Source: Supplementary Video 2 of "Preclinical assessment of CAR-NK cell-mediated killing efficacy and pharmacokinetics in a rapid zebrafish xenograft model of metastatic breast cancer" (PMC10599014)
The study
The authors inject human breast cancer cells, then human NK-92 cells carrying a chimeric antigen receptor (CAR), into the circulation (Duct of Cuvier) of 2-day-old zebrafish, and test whether the larvae can be used to assess CAR-NK cells in vivo.

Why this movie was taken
It is the live-imaging view that includes the host vessels. The host is Tg(flk1:GFP), whose endothelial cells express GFP at a low level (dim green vessels). MDA-MB-231 cancer cells also express GFP (bright green), so cancer cells and vessels share one colour. PD-L1.CAR NK-92 cells carry the red membrane dye PKH26. The anaesthetised larva is in agarose. Single panel, spinning-disk confocal; z-stacks were taken every minute. The printed clock runs from 0 to 220 min; printed scale bar 100 µm. Text labels are overlaid. The exact body region and the delay between injection and imaging are not stated for this movie.

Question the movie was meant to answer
How do the injected CAR-NK cells behave over time relative to the vessels and the cancer cells?

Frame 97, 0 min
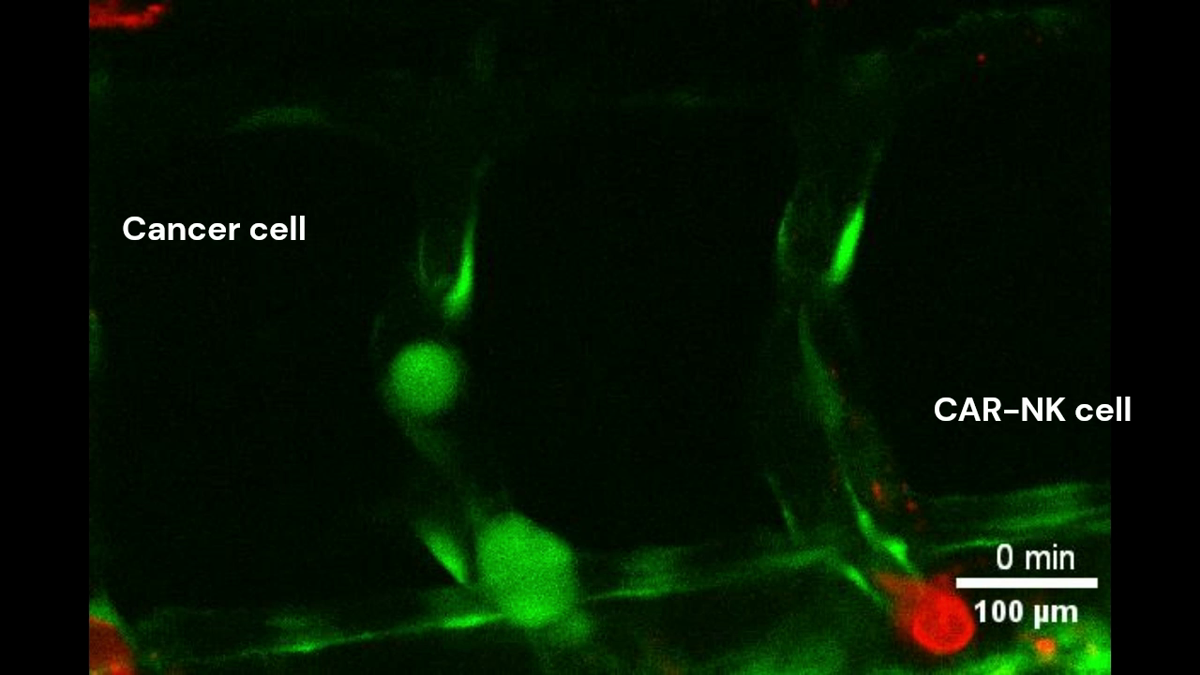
This is a living host circulation carrying two kinds of human cell. The region looks like the larval trunk or tail: two intersegmental vessels climb between the muscle blocks from an axial vessel, toward faint traces of the dorsal connecting vessel. Flk1:GFP marks the endothelium, with thin walls around dark lumens and brighter elongated spots that are probably endothelial cell bodies.

Injected cells travel with the blood until a vessel narrows or they adhere. Two MDA-MB-231 cells, told from endothelium by shape and brightness, appear arrested this way: one is round and fills the width of an intersegmental vessel, and a larger, angular one sits where that vessel meets the axial vessel. The latter could be two overlapping cells.

A PKH26-labelled CAR-NK cell lies at the base of the neighbouring vessel, its membrane rim bright and a broad extension reaching toward the vessel. PKH26 specks nearby may be shed membrane or debris taken up by host phagocytes. Other labelled cells lie at the field's edges.

NK-92 cells kill by contact: the CAR binds PD-L1, then perforin and granzymes are released. No such contact is visible yet, and both cancer cells look intact. The movie tests whether CAR-NK cells stay, crawl or reach targets. The printed scale makes cells implausibly large, so I compare sizes only relatively.

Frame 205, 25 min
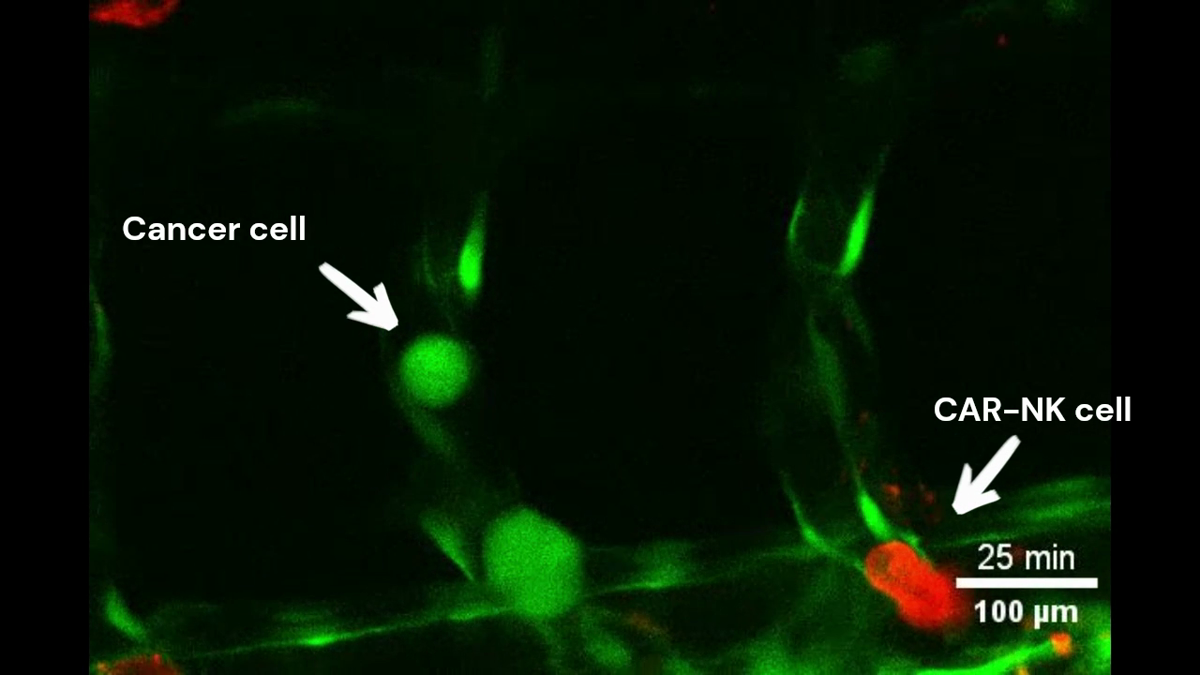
The CAR-NK cell settles into the mouth of the neighbouring intersegmental vessel within about a minute, then stalls there. Between 0 and 1 min it shifts by only about a third of the round cancer cell's width, and the plane changes too. The PKH26-rimmed lobe now seen in the vessel mouth is therefore probably the broad extension coming into focus, and the blurred lobe behind it lies almost where the rounded part was. So small a step could be crawling, in which actin pushes the front and myosin contraction pulls up the rear, or a nudge from blood flow. For the next 24 minutes the cell holds this place but keeps changing shape, and by 21 to 25 minutes a waist separates its two lobes. It is probably squeezing at the narrow opening; two overlapping cells remain possible.

A second PKH26-labelled cell, at the mouth of the next intersegmental vessel, is present at 0 and 1 min and gone by 2 min, probably carried off by flow, so such pauses can be brief.

Both MDA-MB-231 cells stay arrested, shifting only slightly along with the vessels. They keep their GFP and smooth outlines, so their membranes are probably intact. No CAR-NK cell touches them, so killing by contact has not been tested here.

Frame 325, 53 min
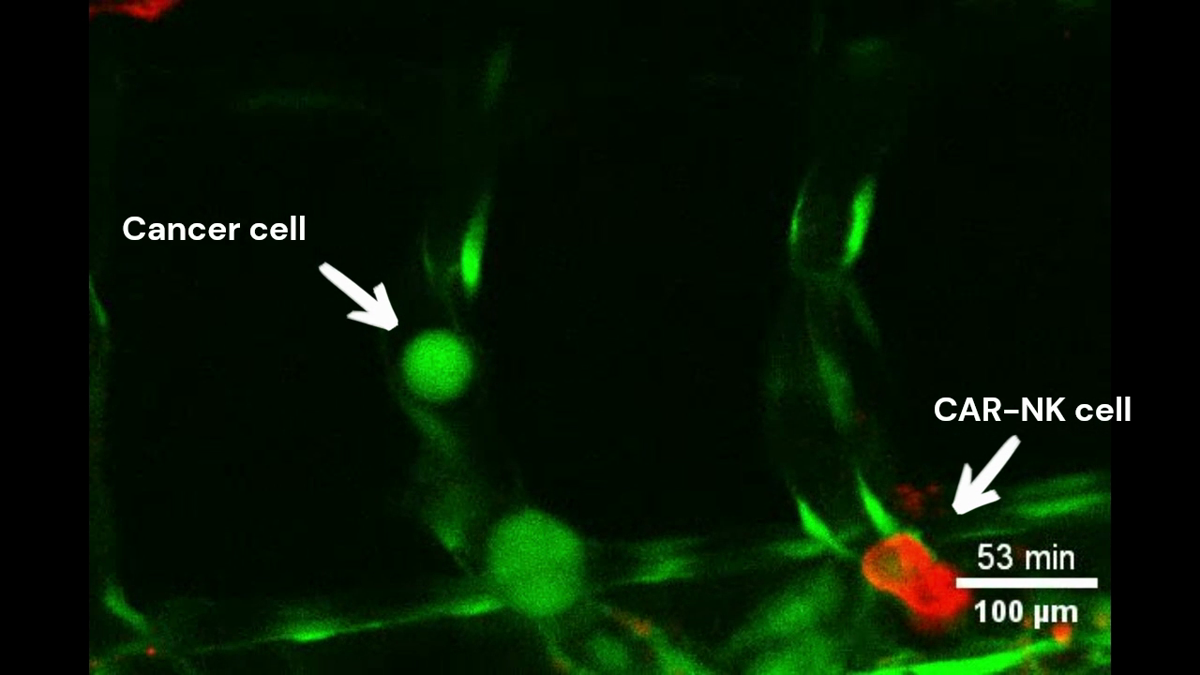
The CAR-NK cell at the intersegmental vessel mouth stays lodged for another 28 minutes and does not climb. Its front lobe remains against the endothelium while its outline changes slightly. By 53 minutes, PKH26 forms a clearer rim around a dim interior in each lobe, as expected for a membrane dye, and the waist is still there. Such a lasting two-lobed form weakens my suggestion of active squeezing; a cell held by adhesion or a tight fit, or two touching cells, explains it as well.

Another PKH26-labelled cell behaves differently. It arrives at 43 minutes at the mouth of the next intersegmental vessel, where an earlier cell also paused, and rests there through 49. At 50 min it has moved dorsally into the vessel mouth, leaving small PKH26 specks behind, and by 51 it has gone. Arrival and departure each within about a minute, around a pause of some seven minutes, fit a cell stopped and released by blood flow better than steady crawling, so not all labelled cells are trapped for long.

Both MDA-MB-231 cells remain arrested, smooth and GFP-filled. No labelled cell visibly touches them, so their survival says nothing yet about CAR-directed killing.

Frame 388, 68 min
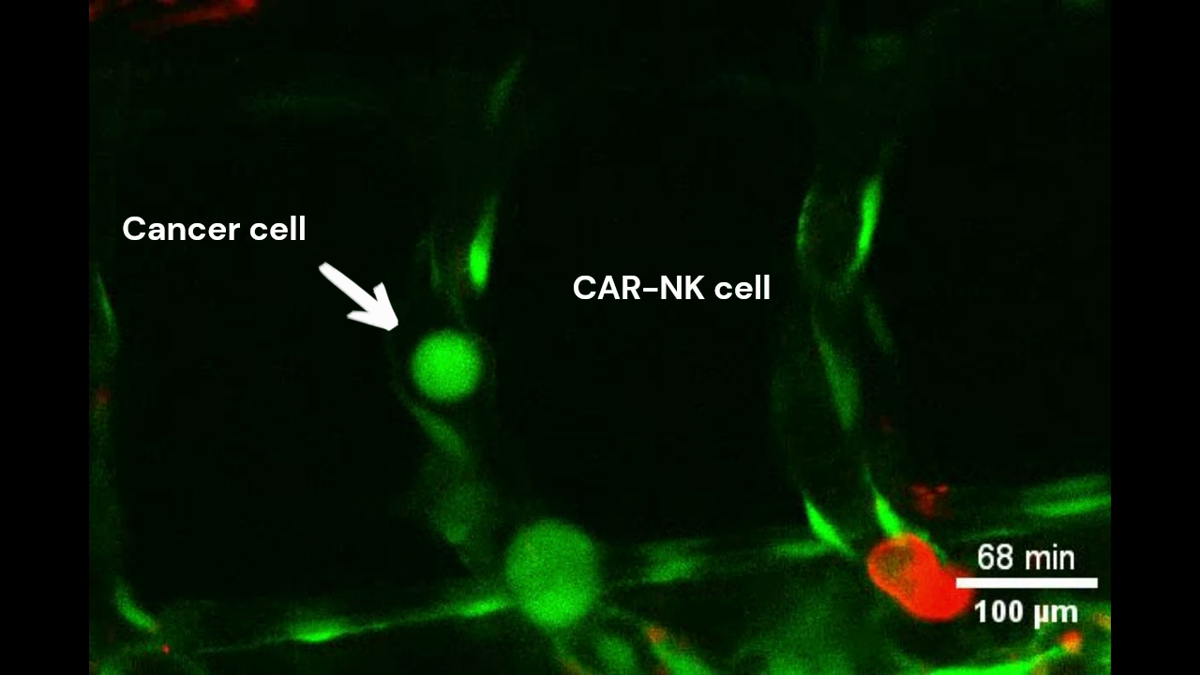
The CAR-NK cell remains held at the mouth of the intersegmental vessel for another 15 minutes, pressed against the same endothelial cell and moving only with the slight shift of the whole tissue. This favours firm adhesion or a tight fit over migration. By 68 minutes its two PKH26-labelled lobes look more continuous and the waist is shallower, perhaps from slow cortical remodelling; a focus change, like the blur at 57 minutes, could also contribute, and one cell versus two remains unresolved.

The small PKH26 specks beside it also keep their place relative to the vessel, so they are not drifting freely in blood; trapped debris or material inside a host cell still fits. At the field's dorsal edge, other labelled material behaves more dynamically: compact at 57 minutes, it stretches into a thin strand by 65 and stays drawn out through 68, as a cell elongating in a vessel would. Crawling and stretching by flow both fit.

Both MDA-MB-231 cells stay arrested, smooth and GFP-filled. With no visible CAR-NK contact, their survival does not indicate resistance to killing.

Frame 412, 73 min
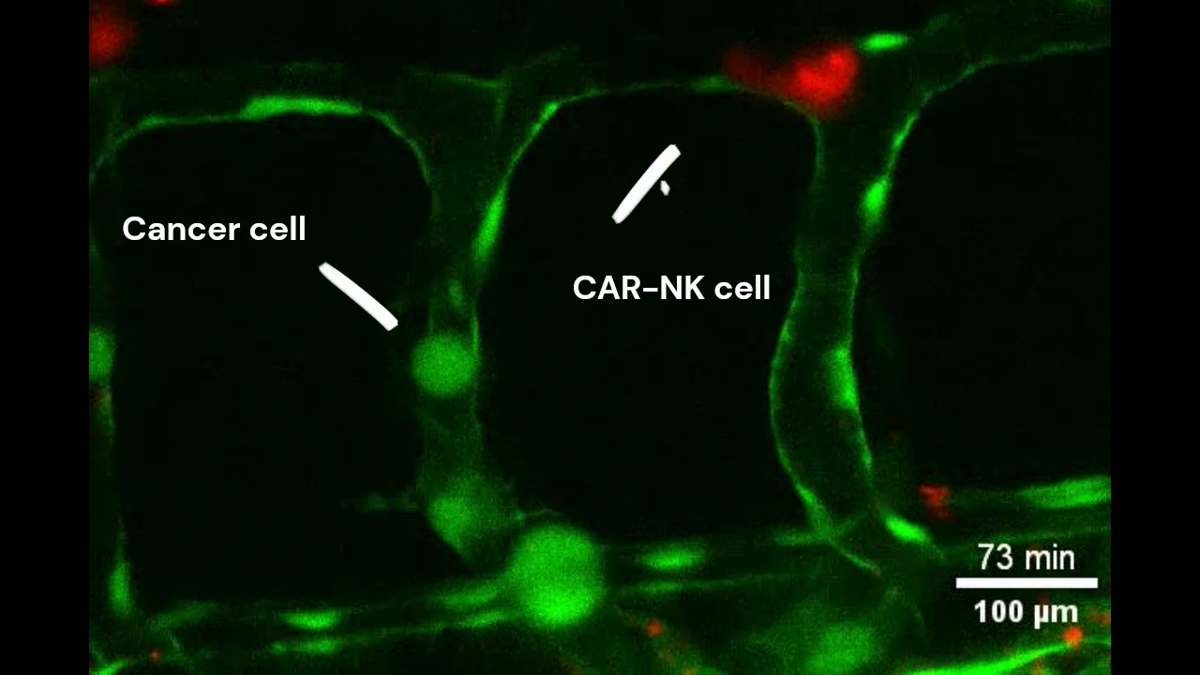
The CAR-NK cell breaks free from the mouth of the intersegmental vessel and passes dorsally through it. At 69 min it has entered the vessel, stretched into a smooth oval between the endothelial cells on either side. By 70 min it has left the base, and a similarly PKH26-labelled cell sits at the dorsal end, where it stays through 73 min. This is almost certainly the same cell, although its passage was not captured. In that same minute the drawn-out labelled material at the dorsal edge gives way to a rounder labelled cell at the far end of the field, probably another cell moving in the dorsal vessel. Covering nearly the whole vessel in about a minute is too fast for lymphocyte crawling, so blood flow probably carried the CAR-NK cell once its adhesion or tight fit gave way. Dorsal transport suggests an arterial intersegmental vessel.

The earlier hold was therefore reversible. The oval keeps about the same area as the earlier two-lobed form, roughly twice that of the round cancer cell, so whatever was lodged moved as one unit: one stretched cell, or two adhering cells. It is now held at the junction with the dorsal longitudinal vessel, with a fainter lobe along it; a different plane at 73 min reveals the continuous endothelium.

Both MDA-MB-231 cells remain arrested and GFP-filled, still without visible CAR-NK contact.

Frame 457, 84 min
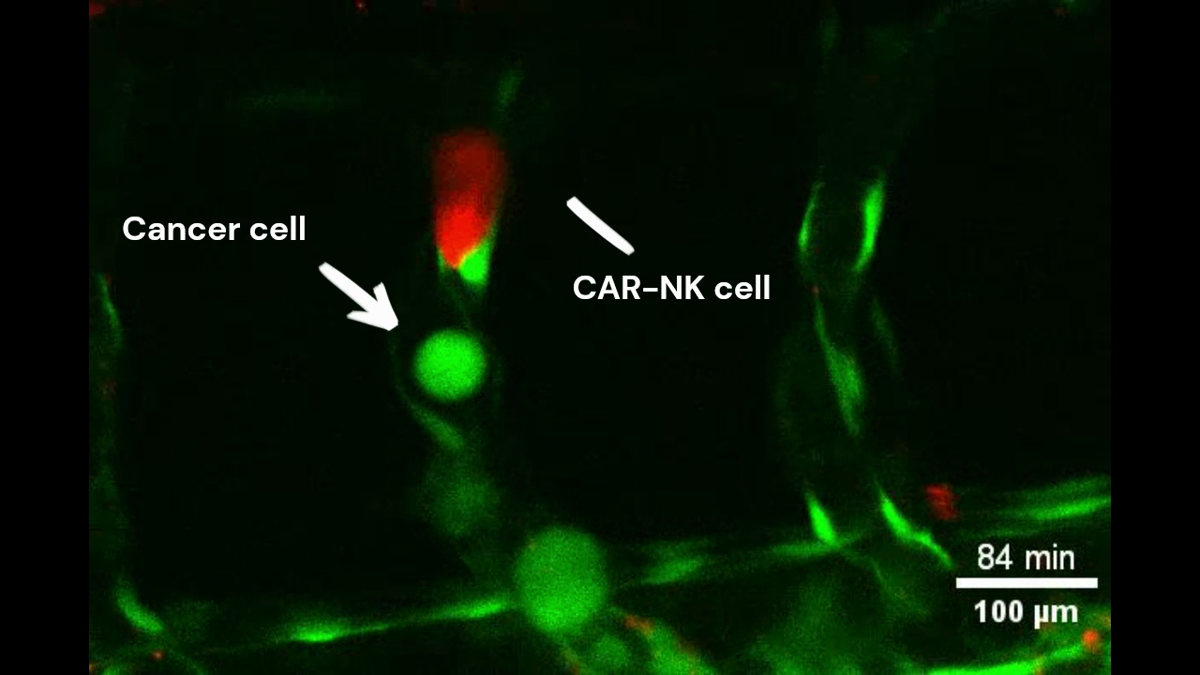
The CAR-NK cell leaves the dorsal junction and travels along the dorsal vessel into the vessel that holds the round MDA-MB-231 cell. Through 80 min it stays near the junction, changing shape only a little; by 82 min it has moved about half a cell length, in two PKH26-labelled pieces that may be one cell partly out of the plane. At 83 min it lies most of the way along the dorsal vessel with a thin trailing tail. At 84 min it is in the neighbouring intersegmental vessel, tapered ventrally against a bright endothelial bulge that now looks more compact, perhaps pressed by it. The intermediate position makes this very probably the same cell, although the turn itself was not captured.

It covers a bit more than two cell lengths in about two minutes, after eight minutes of near rest, which again suggests release into flow rather than crawling; ventral transport would fit a venous vessel. In zebrafish trunks, venous intersegmental vessels are commonly flanked by arterial ones (PMC6294260), as this path suggests. Vessel walls now appear beyond the round cancer cell, so it may not seal the lumen as I first said, and plasma could still pass.

A gap still separates the two human cells. Both cancer cells remain intact, so contact killing is now possible but not yet seen.

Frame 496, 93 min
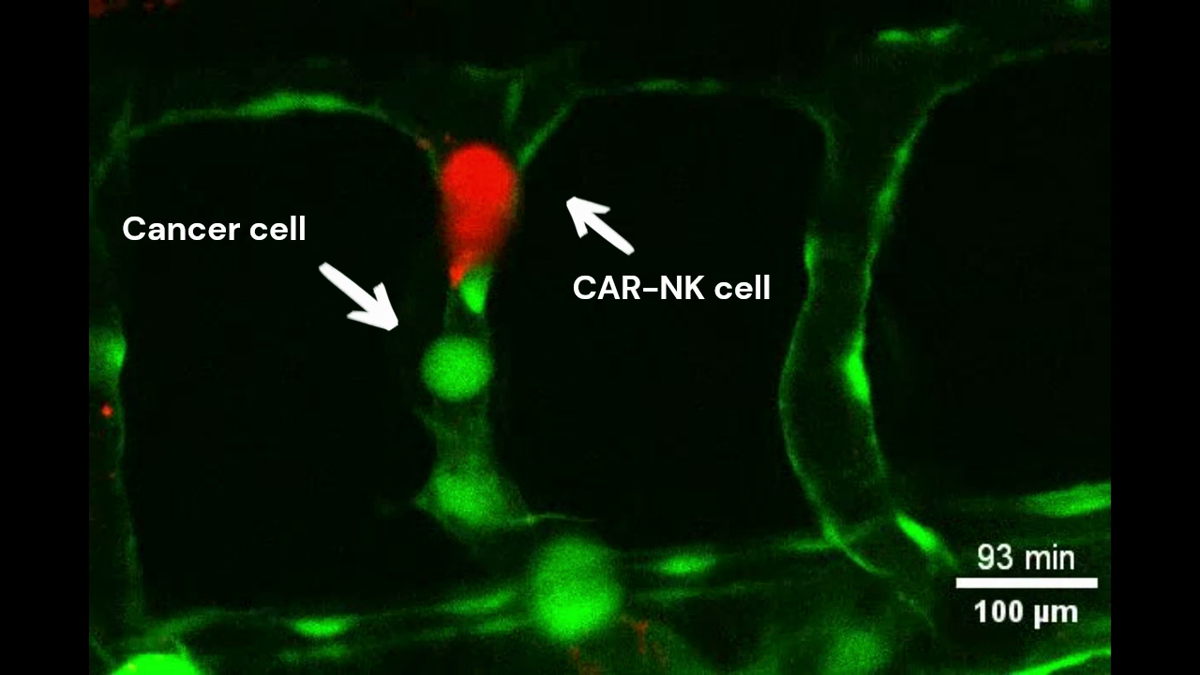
The CAR-NK cell becomes wedged where the dorsal junction funnels into the narrower intersegmental vessel, and its fast transport gives way to slow deformation. Its body holds position for nine minutes while its ventral end, blunt at 85 to 86 min, becomes a narrow PKH26-labelled tip beside the bright GFP bulge from 88 min. The bulge changes from rounded to wedge-shaped, which suggests they press on each other. It is probably an endothelial cell body, though a small cancer-cell fragment cannot be excluded. Blood pressure could be forcing the soft cell into the gap, or its actin could be driving a protrusion.

A different plane at 93 min shows the funnel walls and makes the CAR-NK body look brighter and rounder. In this plane the round MDA-MB-231 cell again nearly spans the lumen, so my doubt about it blocking flow was too strong.

Meanwhile a large, very bright GFP-filled cell arrives within a minute at the base of the next intersegmental vessel: it is absent at 91 min, present at 92 and still there at 93. By brightness and shape it is probably another MDA-MB-231 cell, stopped where the labelled cells paused earlier.

A gap still separates the CAR-NK cell from the round cancer cell, and both original cancer cells stay smooth and GFP-filled, so killing has not begun visibly.

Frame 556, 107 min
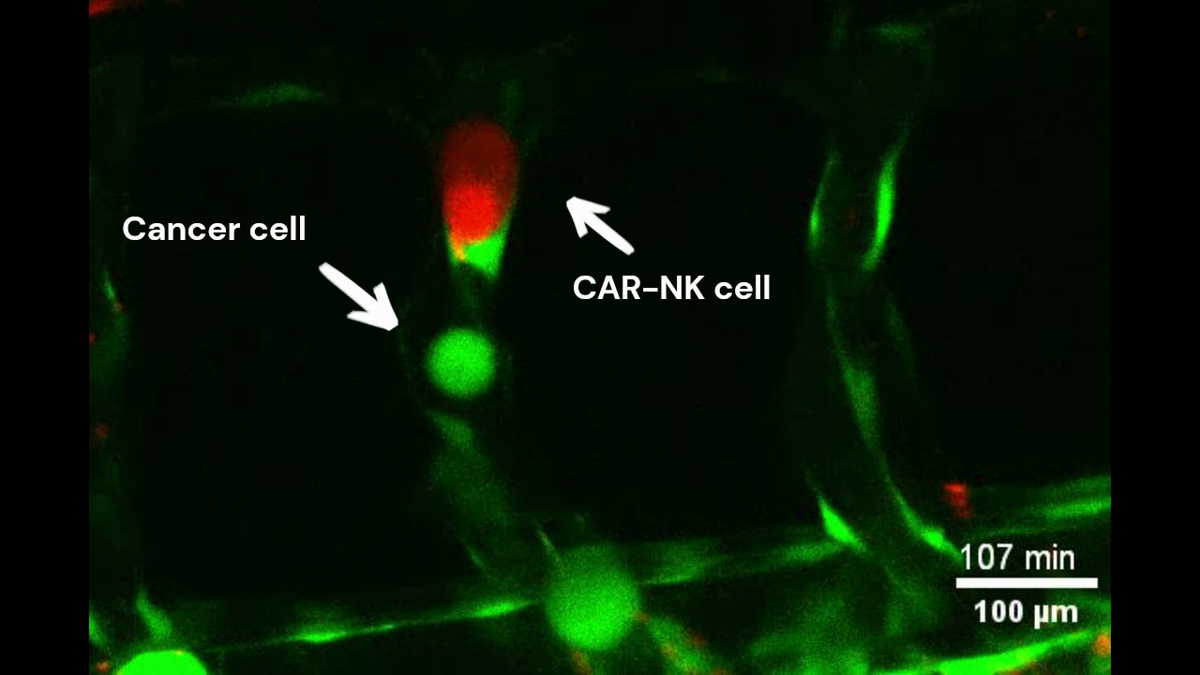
The CAR-NK cell stays plugged in the narrowing intersegmental vessel for another 14 minutes, remodelling its front but not advancing. The plane is back to the usual one by 94 min, so the sudden dimming of its dorsal part is probably optical. From then on, its PKH26-rich ventral end remains pressed against the GFP-bright bulge, and the interface shifts between oblique and flatter while the narrow tip makes no lasting progress. Blood pressure pushing on a stuck, soft cell or weak actin-driven probing could both do this.

The bulge now forms a cap with limbs running into both vessel walls, which strengthens its identity as endothelium. The overlap of the two labels there shows close apposition, not dye transfer or killing.

The larger MDA-MB-231 cell begins to move. It holds its place from 100 to 106 min, then at 107 min slips ventrally by about a fifth of its width and looks rounder, while the neighbouring vessel does not shift. Its grip or fit has probably begun to give way. In this plane faint walls lie outside the round MDA-MB-231 cell, so its apparent fit depends on depth and I cannot say whether it blocks flow. Both stay smooth and GFP-filled, the round one remains separated from the CAR-NK cell, and the newcomer at the next vessel's base stays put.

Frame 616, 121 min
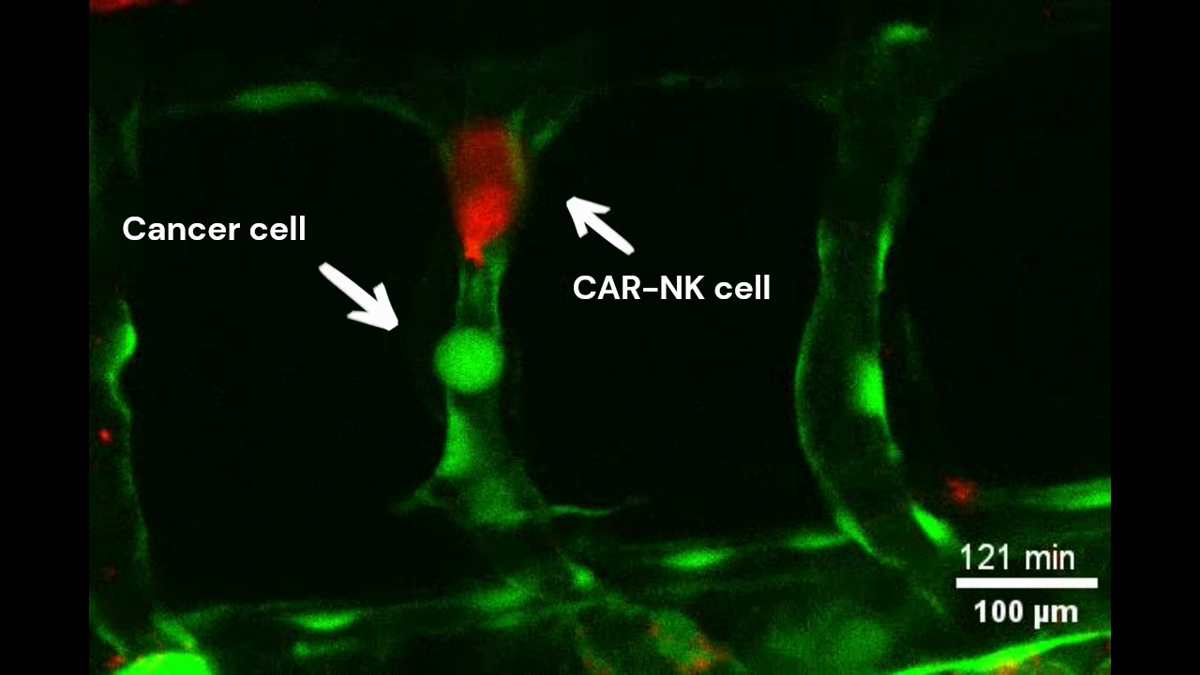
The larger MDA-MB-231 cell leaves its perch where the intersegmental vessel meets the axial vessel. Having slipped and rounded at 107 min, it is gone by 108, while the nearby vessel walls stay in nearly the same focus. The slip just before suggests that it detached mechanically and was swept away by blood, though the departure itself was not captured. Lysis is less likely, since no CAR-NK cell was seen touching it. In the authors' companion killing movie, a contacted target loses its GFP within a minute but leaves a faint remnant; none remains here, although flow could have cleared it. Arrest is therefore reversible for cancer cells too, and a lost cell is not proof of killing. The bright GFP cell at the base of the next vessel was already there and stays, so it is a different cell.

The CAR-NK cell stays plugged and barely moves. At 121 min a changed plane shows its narrow PKH26-rich tip pointing down the vessel between two thin walls, and the bright bulge is no longer in view. The tip has not clearly advanced. The round MDA-MB-231 cell now spans the lumen between walls above and below it, again favouring a tight fit. It remains smooth, GFP-filled and separated from the tip by a short stretch of vessel.

